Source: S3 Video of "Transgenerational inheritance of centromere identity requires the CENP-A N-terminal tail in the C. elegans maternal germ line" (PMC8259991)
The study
CENP-A is the histone H3 variant that marks centromeres. The authors deleted the first 99 amino acids of its N-terminal tail (allele "Δ-tail") and ask what the tail does in the germ line and in dividing embryonic cells of this worm.

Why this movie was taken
It shows an embryo from a mother carrying one full-length (FL) and one Δ-tail copy of CENP-A, to be compared with an embryo from a Δ-tail/Δ-tail mother (another movie). The embryo's own genotype is not known: FL/Δ-tail and Δ-tail/Δ-tail embryos cannot be told apart at this stage. One greyscale panel, no labels. Histone H2B marks chromosomes and γ-tubulin marks spindle poles, both in the same colour (mCherry in the caption; a related figure legend says GFP). Live spinning disk imaging at 20°C, stacks of 10 sections 1 µm apart, every 10 s; no clock or scale bar is visible in the frames supplied, and some file frames are repeats.

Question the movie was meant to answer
How do the chromosomes and spindle poles behave over time during the first embryonic division?

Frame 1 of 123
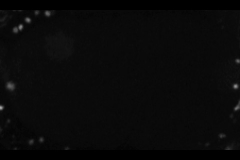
This is a one-cell C. elegans embryo, in which the egg and sperm pronuclei each bring one haploid chromosome set. Normally they condense their chromosomes and meet, and the two sperm-derived centrosomes recruit γ-tubulin and build the spindle. The chromosomes are holocentric: CENP-A chromatin along their length supports kinetochores that bind microtubules, align the chromosomes and resist the cortical forces pulling the poles apart. If kinetochores fail, chromosomes typically missegregate and poles separate too early.

The embryo runs this division largely on products loaded by its mother, who carried one full-length and one Δ-tail CENP-A copy. The movie therefore asks whether a maternal supply that can include full-length protein supports normal division, whatever the embryo's own genotype.

The embryo has not yet entered mitosis. A round, diffuse H2B haze with no visible chromosomes lies near one end, close to a bright body that is probably a polar body, so this is probably the oocyte pronucleus and the anterior end. At the opposite end a second, much fainter H2B haze sits against the cortex, partly outside the field, with two bright foci at its edge. These are best read as the sperm pronucleus and its two centrosomes, already separated and carrying γ-tubulin. A small notch in the side of the embryo may be the pseudocleavage furrow. The other bright spots at the margins probably belong to neighbouring material.

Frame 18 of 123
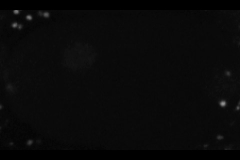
The two pronuclei begin to move toward each other. The sperm-derived centrosomes first spread along the surface of the faint sperm pronucleus, ending their early separation about 30% farther apart, and then move inward together with the H2B haze still between them. This end is therefore the future posterior and the clearer pronucleus is the oocyte's.

The oocyte pronucleus creeps inward at first, then faster toward the end of the interval, while spots outside the embryo do not share its motion, so drift of the whole field is an unlikely explanation. In other C. elegans embryos, dynein draws this pronucleus along microtubules from the sperm centrosomes; that probably explains the speeding up here. It also looks slightly larger, consistent with continued nuclear import. Its chromatin remains diffuse, without distinct condensed chromosomes, so kinetochore function is not yet being tested.

The small notch in the side of the embryo disappears during the interval, as a pseudocleavage furrow would when it relaxes around the time of pronuclear migration, though the cropped field shows too little of the cortex to be sure.

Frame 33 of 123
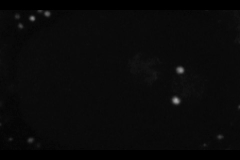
The two pronuclei close most of the gap between them while entering prophase. The oocyte pronucleus advances slowly at first, then makes its main fast run late in the interval, a larger acceleration than the one noted earlier. Both centrosomes lead the faint sperm pronucleus inward, staying about equally far apart. This fits dynein hauling the oocyte pronucleus along astral microtubules while the sperm complex centres itself, though neither microtubules nor dynein is visible. The pronuclei have not clearly met.

The γ-tubulin foci become larger and brighter, especially the initially weaker one, probably because maturing centrosomes recruit more pericentriolar material; changing focus contributes to the flicker.

In the oocyte pronucleus, the even H2B haze resolves into patches and threads around darker spaces, as chromosomes condense. In other C. elegans embryos, CENP-A depletion slows condensation; here it is clearly progressing, but its timing needs a control. Kinetochore attachment is still untested.

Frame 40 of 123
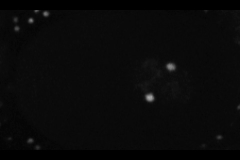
The two pronuclei meet, and the joined complex begins to centre and rotate. The oocyte pronucleus finishes its run first, closing the remaining gap as the sperm pronucleus moves toward it; the two H2B hazes then lie side by side, with a centrosome at either end of their interface. The complex then shifts toward the embryo's middle but remains posterior to it.

The line joining the γ-tubulin foci starts almost crosswise and tilts roughly 30° toward the embryo's long axis, as one centrosome advances farther anteriorly. In other C. elegans embryos, dynein pulling on astral microtubules drives this turn, which sets up a lengthwise spindle. The centrosomes also end modestly farther apart, probably following the paired pronuclei's surface; depth changes could contribute.

Both pronuclei now show patchy H2B, suggesting that the sperm chromosomes are condensing too. The chromatin still occupies two separate territories, with no metaphase plate, so this spacing does not yet test kinetochore resistance to pole separation.

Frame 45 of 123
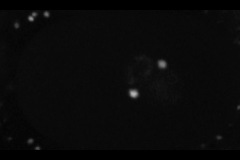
The joined pronuclei continue to centre and rotate while still in prophase. The complex moves steadily toward the anterior, nearing the embryo's middle but remaining somewhat posterior to it. The γ-tubulin-marked axis turns about another 10°, leaving it roughly 45° from the long axis, because the leading centrosome advances faster than its partner. As before, this fits dynein pulling on unequal astral microtubules, though the motor is not visible.

The centrosomes end only about 10% farther apart, and most of that gain comes in one step rather than as sustained separation. They still flank the interface between the pronuclei, so this is probably adjustment around the nuclear surfaces, not premature pole separation.

H2B in the oocyte pronucleus now forms a partial rim around a darker interior, suggesting that condensing chromosomes lie near the nuclear envelope. The sperm pronucleus remains fainter and hazier inside, but a thin rim already traces part of its outer edge, so its chromatin is probably reaching the same stage. With two chromatin territories still distinct and no plate, there is no sign yet of spindle attachment, so kinetochore function remains untested.

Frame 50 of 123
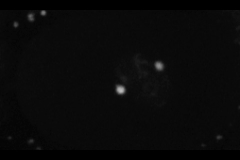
The joined pronuclei finish most of their centring move, then turn further toward the embryo's long axis. The complex first shifts anteriorly with almost no rotation. It then nearly stops just posterior to the middle, while the γ-tubulin-marked axis swings about 15°, leaving it roughly 30° from lengthwise. During this turn the leading centrosome keeps advancing while its partner slips slightly back, so the complex pivots rather than simply being carried forward. Opposing dynein pulls on the two asters would explain this.

The centrosomes keep their spacing through the turn, then gain nearly 10% in the last step. One step cannot distinguish adjustment around the nuclei, or a depth change, from the onset of spindle pole separation.

H2B resolves into clearer strands in the oocyte pronucleus, while the sperm pronucleus keeps its thin rim and gains a few brighter patches inside. Both sets therefore appear to be condensing, but neither has congressed, so kinetochore function remains untested.

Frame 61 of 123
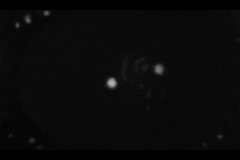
The embryo finishes most of its spindle-axis rotation while its chromosomes condense into separate bodies, in late prophase or around nuclear envelope breakdown. The γ-tubulin-marked axis turns another 15°, to about 15° from lengthwise. The anterior centrosome does most of the travelling, while its partner mainly shifts sideways, which fits continued dynein pulling on the asters.

H2B changes most in the second half: the strands in the oocyte pronucleus shorten and thicken into distinct bars, and the sperm territory, until now mostly haze, resolves into a few faint clumps. The haze between the sperm clumps falls by about half over three or four steps, while the oocyte side keeps most of its haze to the end of the interval. Loss of nucleoplasmic H2B is used as a sign of envelope breakdown in other C. elegans embryos (PMC8714079), so the sperm envelope may be becoming permeable first, although condensation would also clear the haze and no envelope marker is present.

The centrosomes end about 8% farther apart, gaining gradually and levelling off late. This spacing shows no abrupt pole separation. Both chromosome sets still lie scattered, largely on opposite sides of the axis, with no plate, so kinetochores may be about to meet microtubules, but their strength remains untested.

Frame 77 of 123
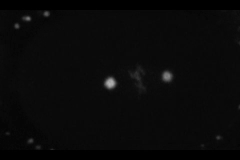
The embryo enters prometaphase and gathers both parental chromosome sets onto the spindle. At first the oocyte and sperm chromosomes only rearrange in their separate territories on either side of the pole-to-pole axis, the sperm set becoming clearer. Late in the interval both move quickly inward and merge into a ragged H2B band roughly midway between the poles, crosswise to the spindle. This implies that the envelopes have opened and microtubules now reach the chromatin.

The γ-tubulin-marked poles end about 15% farther apart, mostly before the chromosomes converge; their spacing then roughly holds as the band forms. The axis finishes within about 10° of lengthwise. In other C. elegans embryos lacking CENP-A, chromosomes fail to align and poles separate too early. Here congression and the steady late spacing are the first evidence of working kinetochores, probably using maternal CENP-A, but the band is not yet a tight plate, and segregation remains untested.

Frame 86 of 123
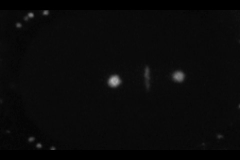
The embryo aligns its chromosomes into a metaphase plate and then begins moving the spindle toward the posterior. The ragged H2B band narrows quickly at first, then more gradually, ending as a thin, nearly straight line midway between the poles, with no chromosomes visibly left outside. Both parental sets have therefore congressed, probably because kinetochores along the holocentric chromosomes are attached from both sides.

The γ-tubulin-marked poles hold their spacing while most of this tightening occurs, then separate gradually by about 12%. The posterior pole moves most, the anterior pole follows more slowly in the same direction, and the plate travels with them. In other C. elegans embryos, stronger dynein-dependent cortical pulling at the posterior displaces the spindle and makes the division unequal; that probably applies here.

This late lengthening, with the plate intact and centred, argues against the premature pole separation typical of kinetochore failure. Sister chromatids have not visibly separated, so segregation remains untested.

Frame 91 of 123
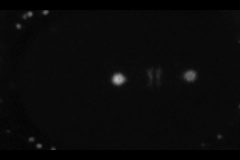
The embryo enters anaphase: sister chromatids come apart and the spindle lengthens while moving further posteriorly. For most of the interval the H2B plate stays single and pole spacing barely changes. The plate then thickens slightly, and in the last step splits into two nearly parallel sets, separated by about a tenth of the pole-to-pole distance. In other embryos, separase triggers this split by cleaving cohesin, probably the cause here.

The γ-tubulin-marked poles gain about 11% in spacing, nearly all in the final two steps. The posterior pole travels nearly three times as far as the anterior one, in the same direction, consistent with stronger cortical pulling at that end. In the step of the split itself, pole separation supplies only about half of the new gap; each chromatid set also comes about 5% closer to its own pole. Anaphase B (poles moving apart) and a small anaphase A-like movement toward the poles therefore seem to begin together, although one 10 s step gives a rough estimate.

No chromatin visibly lags or bridges the gap, so kinetochores apparently hold sisters to opposite poles. Segregation has passed its first test, although faint H2B could hide a fine bridge.

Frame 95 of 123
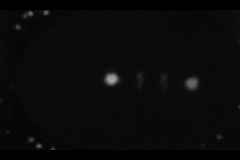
The embryo pulls its sister chromatids well apart as anaphase proceeds. The gap between the two H2B sets widens from about a tenth to nearly a third of the pole-to-pole distance, while the γ-tubulin-marked poles end about 12% farther apart. Pole separation therefore accounts for only about half of the added gap. Each set also comes roughly a tenth closer to its pole, so the small poleward movement begun at the split continues as an anaphase A-like component. A short early-anaphase poleward phase driven by the kinesin-13 KLP-7 has been described in C. elegans zygotes (PMC12621997); changes at the centrosomes could also contribute. In other C. elegans embryos, the central spindle also pushes chromatids apart.

The anterior pole now moves outward most, so the spindle's posterior shift stops and slightly reverses. The posterior pole then swings sharply sideways. This could begin the rocking caused by uneven cortical dynein pulling, but one swing does not establish oscillation.

Both chromatid sets remain compact and roughly parallel, with no visible laggard or bridge, strengthening the evidence for working kinetochores.

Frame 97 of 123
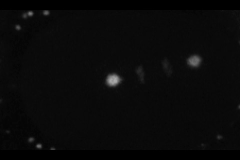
The embryo swings its anaphase spindle sideways, pivoting about the anterior pole while the chromatids continue to separate. The posterior γ-tubulin-marked pole travels about a quarter of the spindle's length across the embryo while the anterior pole barely moves, turning the axis roughly 15°. In other C. elegans embryos, stronger cortical dynein pulling makes the posterior pole rock most; that is probably the cause here. This second large sideways move strengthens the case for rocking, but in those embryos a cycle lasts only about 20-25 s, so sampling every 10 s captures it poorly.

Both H2B sets tilt with the axis and stay centred on it, so the spindle turns as one stiff unit with its chromatids still coupled to it. The poles gain only about 3-4% in spacing, which accounts for most of the slightly wider chromatid gap; pole-to-chromatid distances hardly change, so anaphase B dominates again. No laggard or bridge is visible, even under this sideways load.

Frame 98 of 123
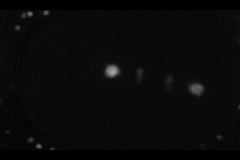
The embryo swings its anaphase spindle back across the long axis, so the posterior sideways motion now reads as true rocking. The posterior γ-tubulin-marked pole reverses its previous move and crosses about a third of the spindle's length, turning the axis roughly 25° to a similar tilt on the other side. The anterior pole moves about a third as far in the opposite direction, so the pivot now lies inside the spindle, near the anterior chromatids, rather than at the anterior pole. In other C. elegans embryos, opposing cortical dynein pulls on each aster alternate in dominance, most strongly at the posterior; that probably drives this reversal.

The poles gain another 3% or so in spacing, and the gap between chromatid sets widens by a similar absolute amount. Pole-to-chromatid distances hold, so anaphase B still dominates. Both H2B sets retilt with the axis, with no visible laggard or bridge, although the H2B signal is faint.

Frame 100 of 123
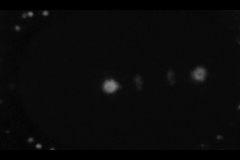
The embryo rocks its anaphase spindle back again, and both ends now swing equally. The γ-tubulin-marked poles each cross about a sixth of the spindle's length in opposite directions, turning the axis about 20°, so the pivot has moved from near the anterior chromatids to mid-spindle. The anterior aster therefore seems to be pulled sideways more strongly than before. Alternating cortical dynein pulls remain the likely cause, though the swing appears as a single jump, so its path is unresolved.

The poles gain about 4% in spacing and the H2B sets move apart by roughly two-thirds of that added length; pole-to-chromatid distances do not shorten, so anaphase B continues. The sets stay near the axis, without a visible laggard or bridge.

Both γ-tubulin foci look slightly broader, and the posterior one shows a darker centre. In other C. elegans embryos, pericentriolar material expands and hollows before cortical forces pull it apart; this may be that process starting, although focus could contribute.

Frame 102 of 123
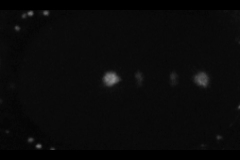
The embryo brings its anaphase spindle back onto the long axis while the chromatids move slightly farther apart. The γ-tubulin-marked poles shift sideways in opposite directions by similar amounts, turning the axis about 8° to almost exactly lengthwise, so the pivot stays near mid-spindle. Sideways cortical pulls may be weakening or balancing, as happens when rocking dies down in other C. elegans embryos, but with sparse sampling this could equally be the middle of another swing.

Pole spacing grows by about 1.5%, while the gap between the H2B sets widens by about 5%. In absolute terms the two gains are nearly equal and pole-to-chromatid distances do not change, so anaphase B alone explains this small step. Both sets stay crosswise to the axis, without a visible laggard or bridge.

The posterior γ-tubulin focus now looks ragged and patchy rather than clearly hollow, and the anterior one tapers toward the chromatids. This fits pericentriolar material beginning to deform under microtubule forces, but the earlier dark centre is not sustained, so hollowing remains uncertain.

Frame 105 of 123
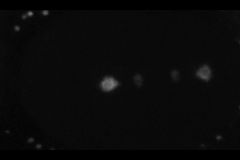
The embryo keeps elongating its anaphase spindle and tilts it off the long axis again, so rocking had not ended when the spindle came straight. The γ-tubulin-marked poles stay nearly lengthwise at first, then move sideways in opposite directions by about 7% of the spindle's length each, turning the axis roughly 8° around mid-spindle. This is far smaller than the earlier 20-25° swings, which suggests that uneven cortical dynein pulls are fading, though sparse sampling could miss larger excursions.

Pole spacing grows by about 5%, the anterior pole moving outward first and the posterior one later. The chromatid gap widens by around 60% of that added length and pole-to-chromatid distances do not shorten, so anaphase B dominates, without a visible laggard or bridge.

Both H2B sets look rounder and more diffuse, possibly early decondensation, but tilting or defocus could do the same. The anterior γ-tubulin focus stays teardrop-shaped and the posterior one becomes angular, consistent with microtubules deforming the pericentriolar material.

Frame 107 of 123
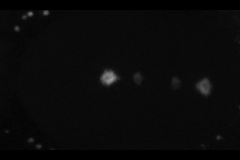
The embryo swings its anaphase spindle back across the long axis while elongation stalls. The γ-tubulin-marked posterior pole crosses about 15% of the spindle's length and the anterior one about half as far the opposite way, turning the axis roughly 12°. The pivot thus returns from mid-spindle to near the anterior chromatids, suggesting that sideways pulling, probably by cortical dynein, is again stronger at the posterior. Because this swing exceeds the last one, the earlier suggestion of steadily fading pulls is weakened, although it remains well below the 20-25° turns.

Pole spacing is unchanged and the chromatid gap grows by only about 2%, within measurement error. Both H2B sets follow the swing as coherent, diffuse ovals, without a visible laggard or bridge.

Both γ-tubulin foci now have a dimmer centre inside a brighter, ragged rim, and the posterior one is drawn out crosswise. This strengthens the case for hollowing and stretching of pericentriolar material, probably under cortical pulling, as seen in other C. elegans embryos late in mitosis.

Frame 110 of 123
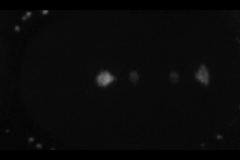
The embryo swings its spindle once more through the long axis, then elongates slightly as the rocking loses ground. The γ-tubulin-marked posterior pole first crosses about 13% of the spindle's length, while the anterior pole moves much less in the opposite direction. This turns the axis about 9°, pivoting between the anterior pole and its chromatids, then it relaxes 1-2° back toward lengthwise. Cortical dynein pulls probably still alternate most strongly at the posterior, though sparse sampling leaves the damping uncertain.

Pole spacing grows by about 2%, mainly late as the anterior pole moves outward, so elongation slows rather than stopping. The chromatid gap takes nearly all of that added length and pole-to-chromatid distances do not change, favouring anaphase B. Both H2B sets remain rounded and hazy, consistent with decondensation, with no visible laggard or bridge.

The posterior γ-tubulin focus stretches further crosswise into a wedge, supporting deformation of pericentriolar material under cortical pulling. The anterior focus keeps its point toward the chromatids but loses its clear dim centre, so hollowing there is less certain.

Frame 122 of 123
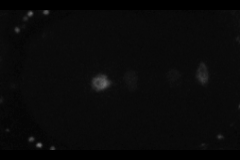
The embryo enters telophase, loosening its segregated chromosomes into two daughter nuclei as rocking dies down. Both H2B masses steadily swell and fade; the anterior one grows by roughly half in both width and length. Its total H2B signal stays about constant while its brightness falls by more than half, so the fading there is chromatin spreading through more volume rather than loss of signal. In other C. elegans embryos, envelopes reform and nuclear import drives such swelling. This strengthens the earlier reading of decondensation.

The γ-tubulin-marked axis now wavers by only about 5°, so cortical pulls are probably weakening or balancing. Pole spacing grows 3-4%, mainly as the anterior pole moves outward, and the chromatin gap takes nearly all of it.

The anterior γ-tubulin focus stays compact, with a dim centre that is clearest at the end; the posterior one stays flattened crosswise and loses over 40% of its signal, against about a quarter for the anterior. Such asymmetric disassembly, with posterior flattening under microtubule pulling, is known in wild-type zygotes (PMC13643532).

A faint notch at one side, roughly level with the gap between the nuclei, may be a starting cleavage furrow, but the field cuts off most of the cortex. No laggard or bridge is visible, so segregation appears successful, as expected if maternal CENP-A suffices. Full-length protein's contribution requires the Δ-tail/Δ-tail comparison.

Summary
The embryo unites two haploid chromosome sets, attaches them to a centrosome-built spindle and separates their sisters. Only 72 of the 123 frames are new, so at 10 s per new frame the movie lasts about 12 min; times below count new frames only.

- Frames 1-40 (to about 3.8 min): the pronuclei meet at about 3.4 min, probably drawn together by dynein, as γ-tubulin foci grow and chromosomes condense.
- Frames 40-61 (to about 5.8 min): the joined complex centres and rotates while H2B resolves into bars and nucleoplasmic haze begins to clear.
- Frames 61-86 (to about 8.3 min): both sets congress into a straight plate. The poles separate late and the spindle shifts posteriorly, as expected from stronger posterior cortical pulling.
- Frames 86-91 (about 8.8 min): the plate splits into two parallel sets.
- Frames 91-110 (to about 10.7 min): the chromatid gap widens, at first about equally through pole separation and movement toward the poles, then through pole separation alone, while the spindle rocks.
- Frames 110-122 (to about 11.8 min): rocking fades, H2B masses swell and fade into daughter nuclei, and γ-tubulin foci reshape. A faint lateral notch may be a furrow, but the cropped field prevents following cytokinesis.

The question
The movie answers this clearly at the resolution available. Chromosomes from both parents condense (frames 50-61), congress (61-77), form a plate with none visibly left outside (86), split into parallel sets (91) and separate without a visible laggard or bridge (95-122). The poles hold their spacing while the plate tightens, lengthen modestly with it intact, then separate strongly at anaphase. Kinetochores therefore appear to work.

The companion embryo from a Δ-tail/Δ-tail mother (S4 Video) behaves differently. Its chromosomes never form a plate, its poles move about 2.5 times farther apart between frames 61 and 86 (here about 1.3 times), and its chromatin is drawn into uneven masses joined by a bridge. The contrast suggests that a mother with one full-length copy supplies something a Δ-tail/Δ-tail mother does not. It is one embryo of each kind, and neither movie labels CENP-A. Faint H2B here could hide fine bridges.

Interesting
1. Centrosomes end differently. By frame 122 the anterior γ-tubulin is compact with a dim centre, while the posterior is flattened crosswise and has lost signal faster. The same asymmetry appears in the Δ-tail/Δ-tail embryo and is known in wild-type zygotes (PMC13643532), so it probably reflects polarised cortical pulling, not the tail. Confidence is high for shape; depth could affect dimming. Test: deplete GPR-1/2 to weaken cortical pulling and measure both centrosomes in full stacks.

2. The anterior focus points at the chromatids. γ-tubulin narrows on that side from about frame 93, clearly by frame 100, and stays so to 122. In the Δ-tail/Δ-tail embryo, which never builds a plate, the anterior focus stays round. Spindle microtubules attached to chromatids may pull on this material, or separating centrioles may distort it. Confidence is moderate for the shape, low for the cause. Test: image tubulin, SPD-5 and a centriole marker, then cut the spindle by laser and see whether the point recoils.

3. Sperm chromatin is fainter and resolves later. Its H2B haze is roughly half to two-thirds as bright as the oocyte's before meeting, and it stays less structured until about frames 50-61. In the Δ-tail/Δ-tail embryo the pronuclei are closer in brightness. It may condense later or have incorporated less maternal tagged H2B; greater depth could mimic both. Confidence is low. Test: measure DNA compaction and CENP-A in both pronuclei with paternally distinguishable tags and finer stacks.

